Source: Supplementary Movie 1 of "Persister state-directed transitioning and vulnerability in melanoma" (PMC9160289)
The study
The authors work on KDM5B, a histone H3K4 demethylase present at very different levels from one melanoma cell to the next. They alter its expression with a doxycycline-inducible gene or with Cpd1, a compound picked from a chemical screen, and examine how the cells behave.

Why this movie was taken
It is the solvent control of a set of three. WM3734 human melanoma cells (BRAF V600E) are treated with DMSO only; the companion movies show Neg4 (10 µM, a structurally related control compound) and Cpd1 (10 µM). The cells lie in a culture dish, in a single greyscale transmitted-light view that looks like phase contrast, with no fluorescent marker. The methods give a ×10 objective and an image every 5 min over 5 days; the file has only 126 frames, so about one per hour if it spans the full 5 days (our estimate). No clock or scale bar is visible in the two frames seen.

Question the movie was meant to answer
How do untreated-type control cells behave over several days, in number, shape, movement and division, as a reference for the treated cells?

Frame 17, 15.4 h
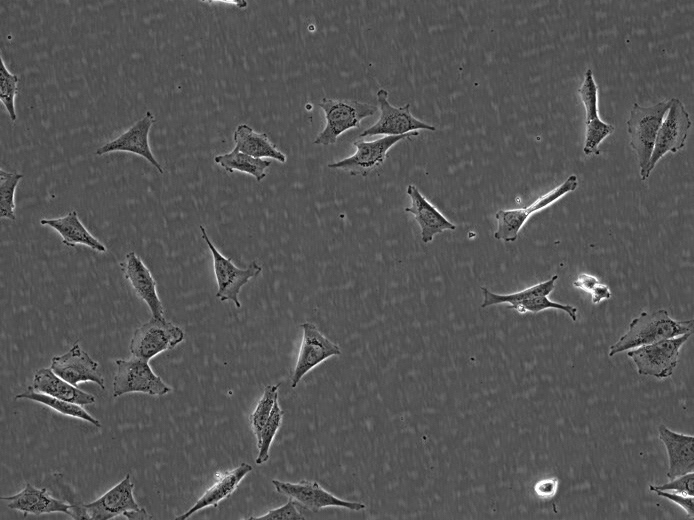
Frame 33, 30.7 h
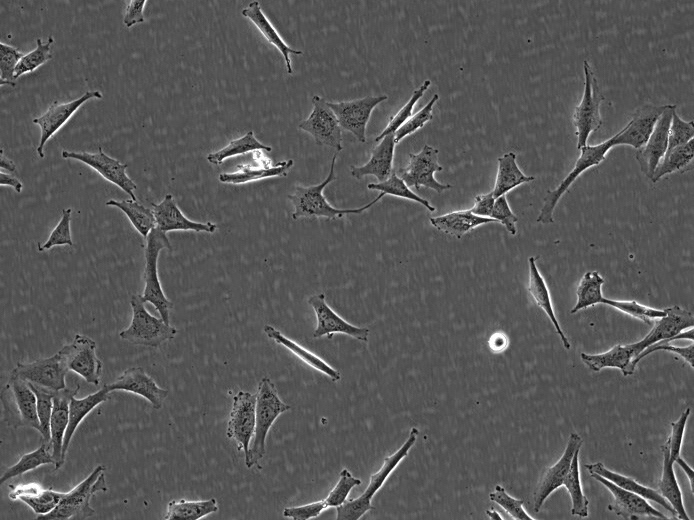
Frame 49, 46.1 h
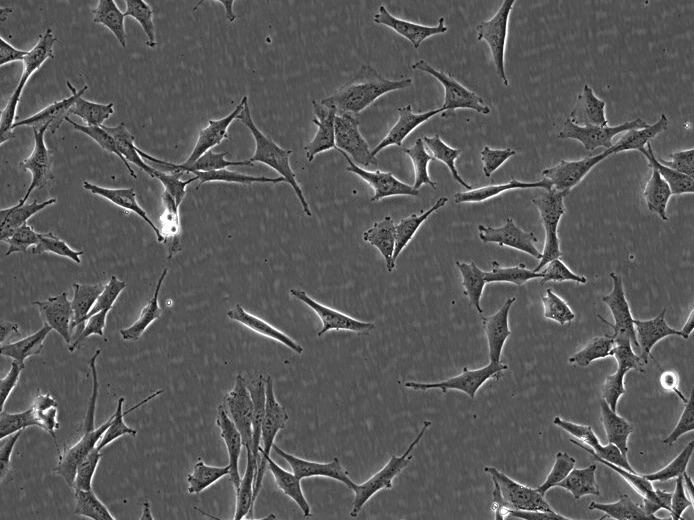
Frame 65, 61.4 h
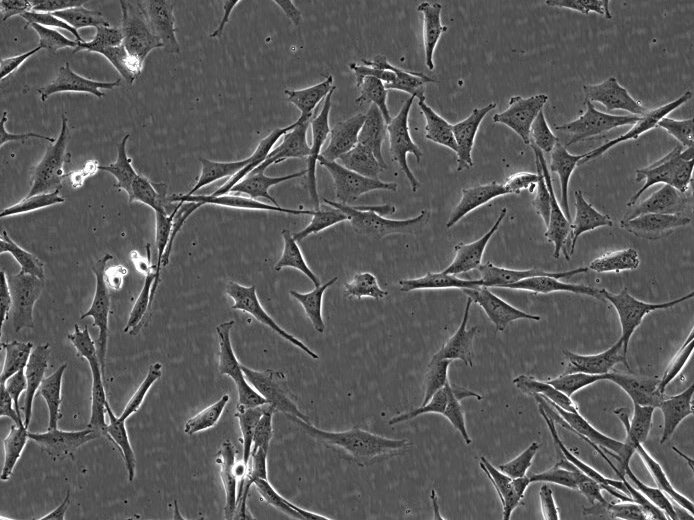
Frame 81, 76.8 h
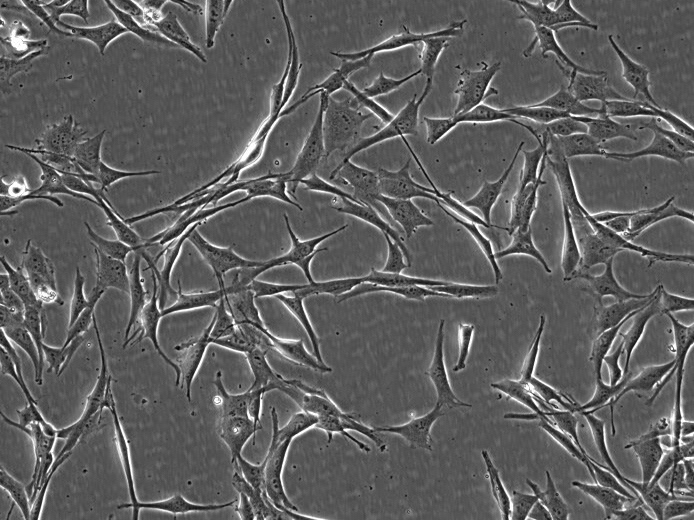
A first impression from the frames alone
Two sisters in the same open patch show very different cycle times. Seen: the mother had split by 21.1 h. One sister rounds at 54.7 h and is two spread cells by 56.6 h, about 34 h later. The other is still an attached, undivided spindle at 72.0 h, about 51 h after birth. For much of that time both share open dish and lie almost parallel, so a local density or medium difference is a weak explanation. Established: KDM5B level varies between melanoma cells and is linked to slow cycling. Inference: unequal inheritance or random switching into a slow state could produce such a split in untreated cells. It is one pair, and crowding hides the late outcome.

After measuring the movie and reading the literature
Some melanoma sister cells divide far apart
In control dishes, most melanoma sister pairs that could be followed divided within four hours of each other, but one pair in each of two control movies divided about 16 hours or more apart, and in both of those pairs even the quicker sister was slow.

What cannot be tested comes first: there is no KDM5B or cell-cycle marker, so unequal inheritance and switching into a KDM5B-high state remain guesses. The comparison of sister pairs with random pairs was not possible with so few pairs.

The observation itself holds. In the DMSO movie a nearly stationary cell divides at frames 22-23. One daughter rounds at frame 58 and is in telophase at 59, 36 frames after birth, about 34.5 h. The other is still one undivided cell at frame 76, at least 53 frames, about 51 h. It then enters a cluster where a division at frame 79 may or may not be its own.

Six other DMSO sister pairs were followed to both divisions. Their cycles lasted about 17-29 frames and sisters differed by 0-4 frames in 6 of 6. So a wide split was seen in 1 of 7 resolved DMSO pairs. These pairs were the ones that could be followed, which favours short cycles and may exaggerate the contrast.

The split is not unique. In the Neg4 control movie a pair born at frame 5 divided at 33-34 and 49-50 frames, a gap of about 16. In both split pairs the quicker sister was also slow. The better description is therefore two slow sisters that leave the slow state at different times, not one normal and one slow cell. Slow cells without a resolved split also occur: a Neg4 pair is undivided in both members for at least 42 frames.

Several measurements limit any special reading. The slower sister was smaller in 2 of 2 split pairs, but by only about 10% in one, and in the other the larger area was obtained by subtraction. The focal mother stayed round for four frames, which looked interesting, but the Neg4 mother did not, so I drop it. The slow Neg4 sister looked blebbed or ruffled for part of its life, which suggests stress there. Crowding is weak: the slow DMSO sister met neighbours only from about frame 67.

The source paper shows a slow tail of unpaired phase durations in control WM164 cells in Fig. 3b and Supplementary Fig. 7 but pairs no sisters in the parts read. Asynchronous sister decisions are already known in 3T3 and PC3 cells, although sisters usually correlate.

Judgement: real, seen in two pairs across two control movies, and most likely ordinary slow-tail heterogeneity (about 75%). What remains new is a small melanoma example of a known phenomenon.

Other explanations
1. Unequal division (size or a determinant): about 15%. For: slower sister is the smaller in 2 of 2 split pairs, one difference only about 10% and the other by subtraction. Against: the larger sister was slow too; spread area is not volume. KDM5B as the determinant has no measurement for it.
2. Delayed mitotic exit of the mother: about 4%, lowered. Four round frames in the focal mother, but about 2 in the Neg4 mother; cannot explain a sister difference.
3. Local crowding: about 3%. L met neighbours from about frame 67, aged 44; the slow Neg4 sister was isolated.
4. Stress or damage in the slow cell: about 2%. For: the slow Neg4 sister blebs or ruffles from frame 33 to 46. Against: it respread and divided; L looked smooth.
5. Tracking error: about 1% to frame 76, higher afterwards.

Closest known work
Nearest, opened: PMC8703172. Same: sisters in a clonal line make G0/G1 decisions at different times (3T3 20-40% of cells entering G0, 1-15 h; PC3 30% of daughters, within 1-6 h, over 20 h with Gas6). It also cites asymmetric AKT divisions in MCF7/HCT116 (Dey-Guha, not opened). Different, and all that is left as new: melanoma line WM3734, solvent or inactive-compound control, gaps >=16 frames between divisions, and both sisters slow; two pairs only.
Opened: PMC6299096, sister correlation 0.73. PMC7018508, similar sister cycles, inherited factors, partitioning noise and censoring bias. PMC9160289, the source.
Abstract only: PMC13624361. Not available: PMC2882693.

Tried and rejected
Replacement of L at frames 71-76: rejected. Duplicate frames: none flagged. L's fate after 77: unresolved. Second-generation DMSO pairs: too crowded. Prolonged maternal rounding as a marker: failed in the Neg4 pair. Division of the upper sister of the frame-24 Neg4 pair at 42: rejected, both remain beside a loose telophase pair. DMSO births at 28-29: sisters not separable from neighbours, not used. Direct area of the faster Neg4 sister: segmentation merged it with its sister. A sister correlation and a test against random pairs were not run: 8 resolved pairs, one censored and chosen by eye, are too few.

